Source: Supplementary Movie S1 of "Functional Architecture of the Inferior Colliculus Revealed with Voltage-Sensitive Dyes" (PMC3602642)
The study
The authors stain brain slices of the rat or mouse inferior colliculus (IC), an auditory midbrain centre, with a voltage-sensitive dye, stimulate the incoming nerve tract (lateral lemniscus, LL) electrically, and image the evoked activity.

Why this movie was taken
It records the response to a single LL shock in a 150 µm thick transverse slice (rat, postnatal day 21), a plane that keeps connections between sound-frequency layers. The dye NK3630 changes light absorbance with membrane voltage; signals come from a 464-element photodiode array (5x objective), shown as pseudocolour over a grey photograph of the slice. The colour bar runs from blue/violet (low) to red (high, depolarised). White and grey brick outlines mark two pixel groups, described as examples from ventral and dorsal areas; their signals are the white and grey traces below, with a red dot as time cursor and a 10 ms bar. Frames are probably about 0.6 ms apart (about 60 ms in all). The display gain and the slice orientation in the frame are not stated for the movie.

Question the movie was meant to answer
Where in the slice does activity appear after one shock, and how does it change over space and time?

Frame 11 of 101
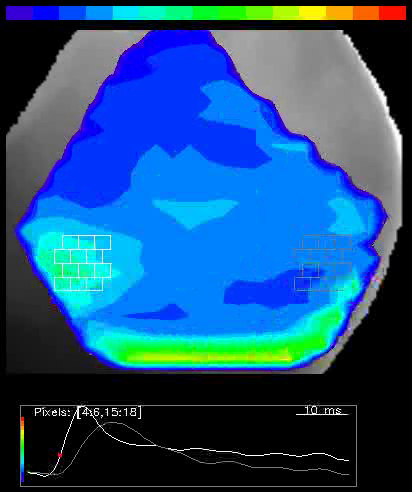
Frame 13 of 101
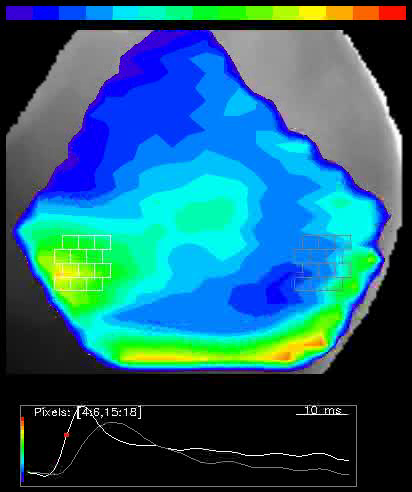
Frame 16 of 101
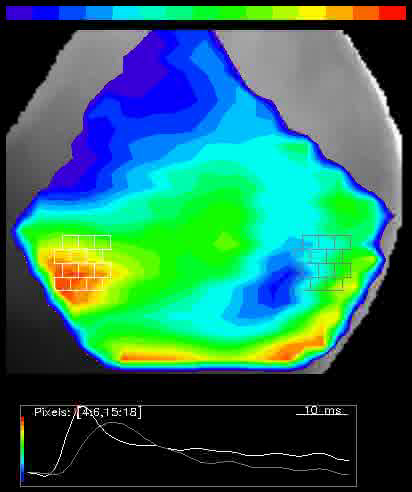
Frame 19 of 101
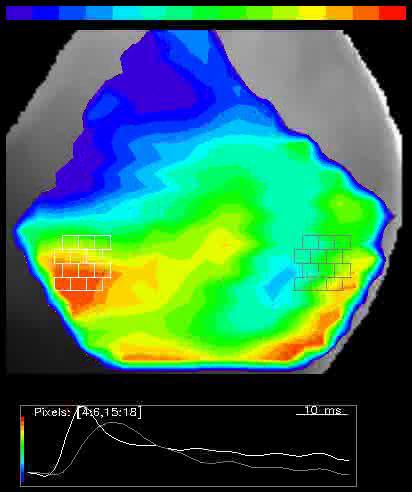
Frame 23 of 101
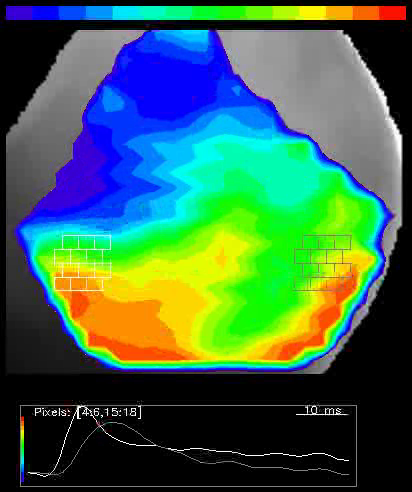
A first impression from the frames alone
The pocket belongs to a curved corridor that fills late and empties early. Seen: in frames 11-18 the low pocket continues as a wedge toward the tissue below the ventral group and as a weaker corridor upward between mid-slice and the dorsal margin. It fills by frame 23. In frames 38-63 a low region reappears through much of the same territory, starting at the pocket and widening. The notes described mainly the pocket, not this repeated geometry. Inference: a short, late response in one coherent strip could reflect sparse direct lemniscal input, recruitment through local synapses, stronger local inhibition, or fibre-rich tissue with different dye signals. A simple staining deficit should reduce amplitude without shifting timing.

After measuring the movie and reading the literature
A late, brief, undershooting pocket in auditory midbrain
In one recording from one midbrain slice, a patch between the two main active zones depolarises about 2-4 milliseconds later than its neighbours after a single nerve shock and then drops slightly below baseline, whereas the "curved corridor" said to share this timing does so only in part.

First, the limits: this is one recording from one slice. No other movie is a single-shock transverse recording (0 of 5 usable), and no blocker, stain or repeat trial is available, so recurrence and cause are untested.

A shock to the lateral lemniscus first depolarises the ventral inferior colliculus, where the fibres enter; activity then reaches the centre and the dorsal edge. The first reader saw a curved corridor between these zones that fills last and empties first. I decoded the pseudocolour into traces and mapped onset, half-rise and half-decay.

The pocket is real and late. It reaches half-rise at frame 20.2, against 13.8 in the centre and 16.3 in the dorsal group, 2.3-3.8 ms behind. Of 136 interior sites, the 14 latest lie in and just around it, and 35 late ones trace a curve from below the ventral group part-way towards the medial side. Weak signal does not explain this, because comparably weak sites rise early; nor does blur from neighbours, whose mixture fits poorly.

The corridor is not one unit. Lower limb and pocket start late and respond briefly. The upper limb starts with its neighbours, rises slowly and decays no earlier than the centre. "Empties early" holds against the dorsal side only; some ventral sites decay sooner. The low territory returns with moderate overlap (15 of 28 sites by frames 59-63, only 8 of 28 at 38-41), and ranking does not confirm that it starts at the pocket. The bright lower border is unreliable, being lit before the response.

One feature was missed. The pocket later settles below baseline: 8 of the 14 latest sites do so, 6 do not; 5 of the 15 undershooting sites lie elsewhere. Late excitation alone would not predict undershoot, so inhibition is plausible, but the lower limb is late without it, and the early dip is under one colour step.

The paper leans the same way. Figure 3, from a slice that looks the same, marks mixed depolarising-hyperpolarising pixels close to the pocket by my hand registration, and the text infers strong local inhibition; but its mixed traces start promptly. Figure 7 plots the pattern, while the text describes the bright bands, not the gap. The Discussion calls cross-laminar activity weak, delayed and perhaps secondary, which fits local recruitment nearly as well.

Best reading: late, probably indirect excitation, with inhibition about 45% likely as a major part. Repeated trials under GABA-A and glycine blockers would decide: inhibition predicts earlier onset and loss of undershoot in the pocket.

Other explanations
1. Sparse direct lemniscal input with local second-order recruitment, no special inhibition: about 38%. Untested. For: the latest sites lie between the ventral, central and dorsal fronts; lower limb is late without undershoot; the paper calls cross-laminar activity weaker, delayed and possibly secondary. Against: does not by itself give undershoot. Can coexist with the favoured account.
2. Fibre-rich tissue or different dye/membrane composition: about 8%. Untested by stain. Alone it scales amplitude; weak sites are not the late ones.
3. Staining deficit or display threshold: about 3%. Lateness survives per-site normalisation and an absolute 1.5-bin criterion (pocket 18.4; other sites 9.4-13.6).
4. Optical scatter or interpolation: under 2% for the delay. A non-negative simultaneous mixture of five neighbours gives R2 0.74, with residuals to -2.2 bins early and +1.6 during decay; blur would advance onset.
5. Electrical, edge or baseline artefact: about 4%. The bottom rim is bright in frames 1-4 and dips at 5-6 (supplied frames), so the lower border of the corridor is unreliable; the pocket is interior and its delay holds against interior sites.

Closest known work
PMC3602642 (source; the only paper opened, so the nearest opened one): same movie; plots the pattern in Figure 7, reports mixed/hyperpolarising pixels, graded onset and delayed cross-laminar activity. Left as new: measured onset and duration maps showing that the gap between bands holds the latest sites (14 of 136) and that 8 of those 14 undershoot, in one recording.
PMC8592287 (not opened, abstract only): translaminar neurons in guinea pig with axons ending in two or more laminae or cortex; possible substrate for indirect recruitment.
PMC7588072 (not opened, abstract only): time-domain response gradients of single mouse neurons; not a slice map.
PMC6085899 (not opened, abstract only): small input domains in bat inferior colliculus; anatomy only.
No other voltage-dye study of inferior colliculus slices appeared in five searches; open-access titles and abstracts only.

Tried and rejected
Staining or amplitude account (weak sites are not the late ones). Passive blur (mixture fit fails). Simple delayed copy of one neighbour: best R2 0.84 with the lower limb at 2 frames, 0.63 central, 0.48 dorsal group, 0.45 ventral. One uniform corridor: rejected, since the upper limb has ordinary tangent onset and central-like decay. "Empties first": rejected, ventral and ventral-medial sites can decay earlier. Cross-movie replication: not possible with the planes and thresholds provided.

